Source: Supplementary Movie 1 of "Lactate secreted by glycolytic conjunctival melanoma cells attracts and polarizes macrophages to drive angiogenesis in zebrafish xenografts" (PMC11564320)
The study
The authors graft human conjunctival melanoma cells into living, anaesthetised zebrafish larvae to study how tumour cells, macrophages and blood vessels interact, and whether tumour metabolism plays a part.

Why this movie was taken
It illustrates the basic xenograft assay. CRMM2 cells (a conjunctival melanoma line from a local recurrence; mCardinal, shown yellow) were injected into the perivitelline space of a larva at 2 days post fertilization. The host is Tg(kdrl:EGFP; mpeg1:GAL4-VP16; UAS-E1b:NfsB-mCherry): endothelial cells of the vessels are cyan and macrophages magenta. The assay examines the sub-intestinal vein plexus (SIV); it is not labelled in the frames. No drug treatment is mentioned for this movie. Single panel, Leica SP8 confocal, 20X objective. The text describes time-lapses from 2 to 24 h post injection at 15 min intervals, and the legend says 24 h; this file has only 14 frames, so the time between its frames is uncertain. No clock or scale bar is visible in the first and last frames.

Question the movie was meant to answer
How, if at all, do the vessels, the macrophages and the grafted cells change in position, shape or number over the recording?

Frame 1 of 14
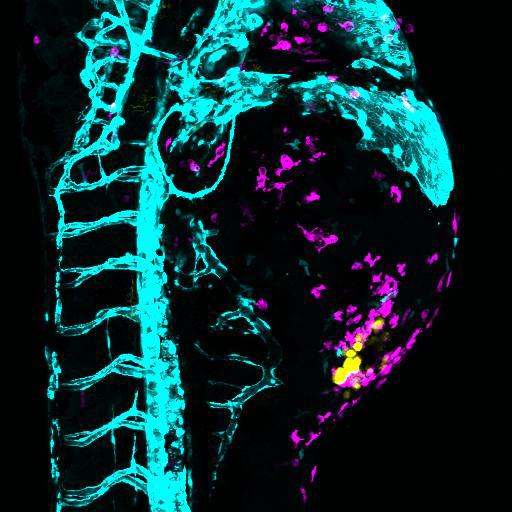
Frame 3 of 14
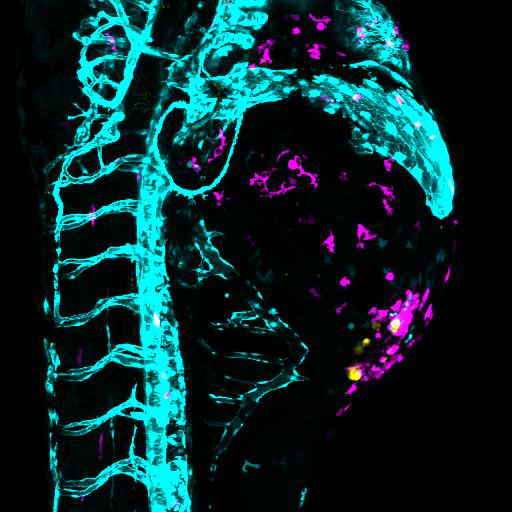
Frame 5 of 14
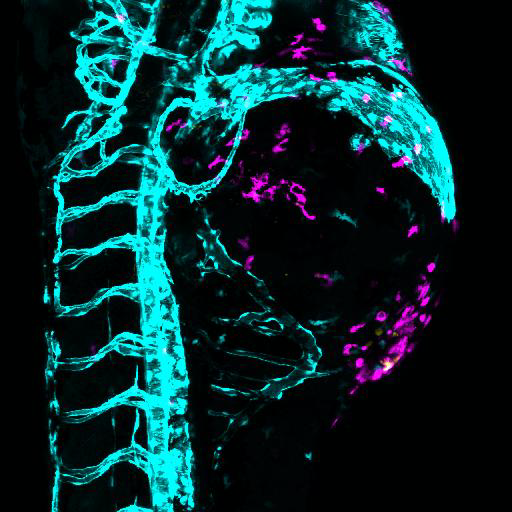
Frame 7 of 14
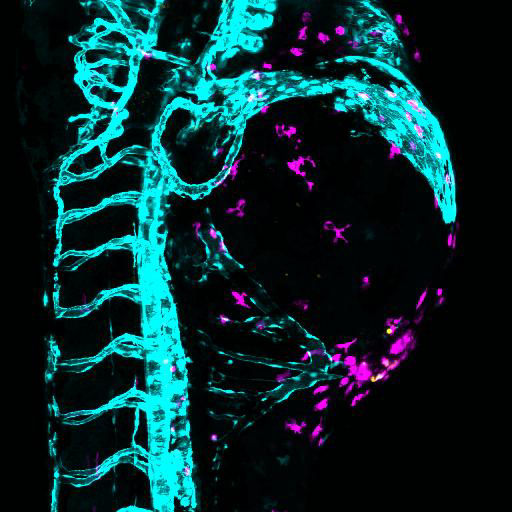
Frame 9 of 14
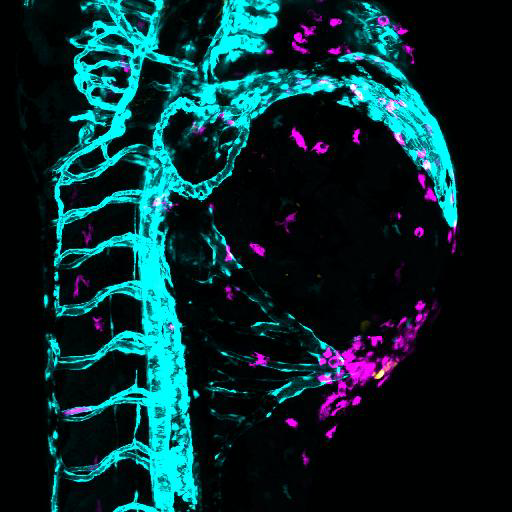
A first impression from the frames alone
The SIV becomes a taut-looking fan, as if its apex were mechanically anchored. Frames: the arcade starts as a rounded front with roughly parallel cross-branches. From about frame 6 both limbs straighten and the cross-branches converge like spokes on one point beside the macrophage mass, and this geometry holds to frame 14. Known: a normal SIV usually forms a broader basket over the yolk. Inference: besides chemical guidance, the apex could be tethered to the macrophage-rich injection site, or pulled as the trunk slides headward and the yolk changes shape, so that traction draws the plexus into a point. The notes describe narrowing but do not consider tension.

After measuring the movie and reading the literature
Yolk vessels reach toward a grafted tumour
In one fish larva, a rounded bed of vessels on the yolk becomes a pointed fan aimed at grafted tumour cells; about two thirds of the sharpening happens before macrophages are seen touching its tip, and the inner branches do not look taut, so the paper's own account of vessel growth toward the graft fits better than a mechanical anchor, though force was never tested.

No cut, force measurement or cell tracking exists for this movie, so any mechanism is untested. What follows is one larva in one movie.

The vessel bed does become a pointed fan. The angle between its limbs falls from about 115 degrees to 74 by frame 8, then holds; a second choice of apex gives the same course. The front advances about 79 px. The description is otherwise only partly right. Narrowing begins at once, not near frame 6: 26 of 40.5 degrees are lost by frame 5. One of the two limbs straightens measurably, the caudal one; the rostral limb is nearly straight throughout by a smooth edge fit. Inner branches are curved, wavy or interrupted by eye, and two point away from the apex, so they are not taut spokes.

Timing weakens an anchor as the main cause. Macrophage signal first overlaps the vertex at frame 6, after about two thirds of the narrowing, and an endothelial spike already points at the graft from frame 1. My first count put contact a frame later; overlapping pixels had been excluded. Cells also came within 8.6 px at frame 4, and brief contacts between frames would be missed. Advance does not slow at contact, only after frame 8, so speed does not discriminate. Vessel area and width rise, but both measures are biased.

Trunk sliding is real (37-44 px), yet shifting only the bases leaves or widens the angle, whereas shifting only the apex reproduces the narrowing.

The source paper reports this geometry. It says the bed is deformed toward the injection, plots the angle, finds no change with vehicle despite early macrophages, and loses the response on macrophage ablation or 2DG pretreatment. By eye a pointed fan is clear in 6 of 8 untreated CRMM1, CRMM2 or 4T1 panels; two CRMM1 panels are blunter, and one vehicle panel dips to a shallow point. Ablation cannot separate a signal from a pull. Figs 4 and 5 hold no vessel images; the supplementary text was read, but its figure images could not be shown.

The nearest opened papers describe collective endothelial migration in this plexus and transient macrophage contacts on vessel tips in other xenografts. Beyond them remains only the order of narrowing and contact in one larva.

I judge directed vessel advance the main cause at about 70%, inferred, and macrophage tethering at about 15%. Cutting the apex before and after contact, with tracked endothelial nuclei, would decide. The finding is essentially the paper's own result.

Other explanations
1. Apex tethered to, or pulled by, the macrophage-rich mass: about 15% as main cause. For: overlap with macrophages from frame 6; another 8.6 degrees lost in frames 6-8; the caudal limb straightens by frame 8; the response needs macrophages. Against: 26 of 40.5 degrees come earlier; the rostral limb shows no straightening trend; inner branches are curved or interrupted by eye. One bright graft cell stays at x 372-380 in frames 8-14 while the apex moves 20 px closer, so it is not a fixed-length tie, but contraction would also shorten the gap.

2. Traction from the sliding trunk or yolk change: about 5%. For: the trunk slides 37-44 px and the caudal branch bases partly follow by eye. Against: bases-only shift gives 106 from 105 degrees, or 142 from 115. Yolk shape was not measured.

3. Normal SIV growth alone: about 5%. Against: vehicle series stays a basket and is reported as unmodified. One vehicle panel (Fig. 3c) dips to a shallow point, so shape alone is not fully specific.

4. Drift, focus or projection: about 5%. Against: the change is relative between landmarks of one vessel bed and recurs in stills. Depth cannot be checked.

Traction generated by the leading endothelial cells themselves is part of migration, could coexist with the main reading, and is untested.

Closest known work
Nearest: PMC11564320 (source; passages and all six main figures opened). Same geometry, measured as SIV angle and elongation, macrophage dependent. What is left beyond it: only the within-movie order of narrowing and macrophage contact in one larva, which is a detail.

PMC6307908 (opened, passages): in zebrafish xenografts, macrophages stay on growing graft-vessel tips for 69 min on average, then leave. Same cell contact; graft vessels rather than SIV shape. It also means brief contacts could fall between frames here.

PMC13723401 (opened, passages): the SIV plexus expands ventrally by collective, flow-independent endothelial migration. Supports migration as the ordinary motor; no graft.

PMC3763412 (opened, passages): grafted cancer cells induce ectopic SIV vessels, counted and measured; no fan angle or tension seen in those passages.

PMC8124397 (opened, passages): SIV basket by 72 hpf and FGF2 or tumour-cell assays; no mechanical reading seen in those passages.

PMC4527825 and PMC11711618 (search openings only, not opened): tension or traction at sprout tips in a model and by traction microscopy; not SIV. My searches for macrophage traction on vessels returned no test in this assay, which does not show that none exists.

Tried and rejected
Automatic apex and width from the largest green component: unstable, the arcade fragments. Shortest-path trace: the rostral trace slips to inner branches (its path/chord even rises, 1.08 to 1.18) and is rejected; the caudal trace agrees in direction with the later fit (1.09 to 1.03). Outer-edge scan: jumps on specks, rejected. Replaced by a smooth outer-edge fit, which found no rostral straightening. Yellow centroid as graft position: unusable after frame 4; one bright cell was used instead for frames 8-14. First macrophage mask excluded pixels overlapping green and so dated contact at frame 7; corrected to frame 6. Withdrawn from my first draft: contact only at frame 7, slowing on contact, lack of thinning as strong evidence, and straightening of the rostral limb. Nucleus tracking: not attempted, interval too long.

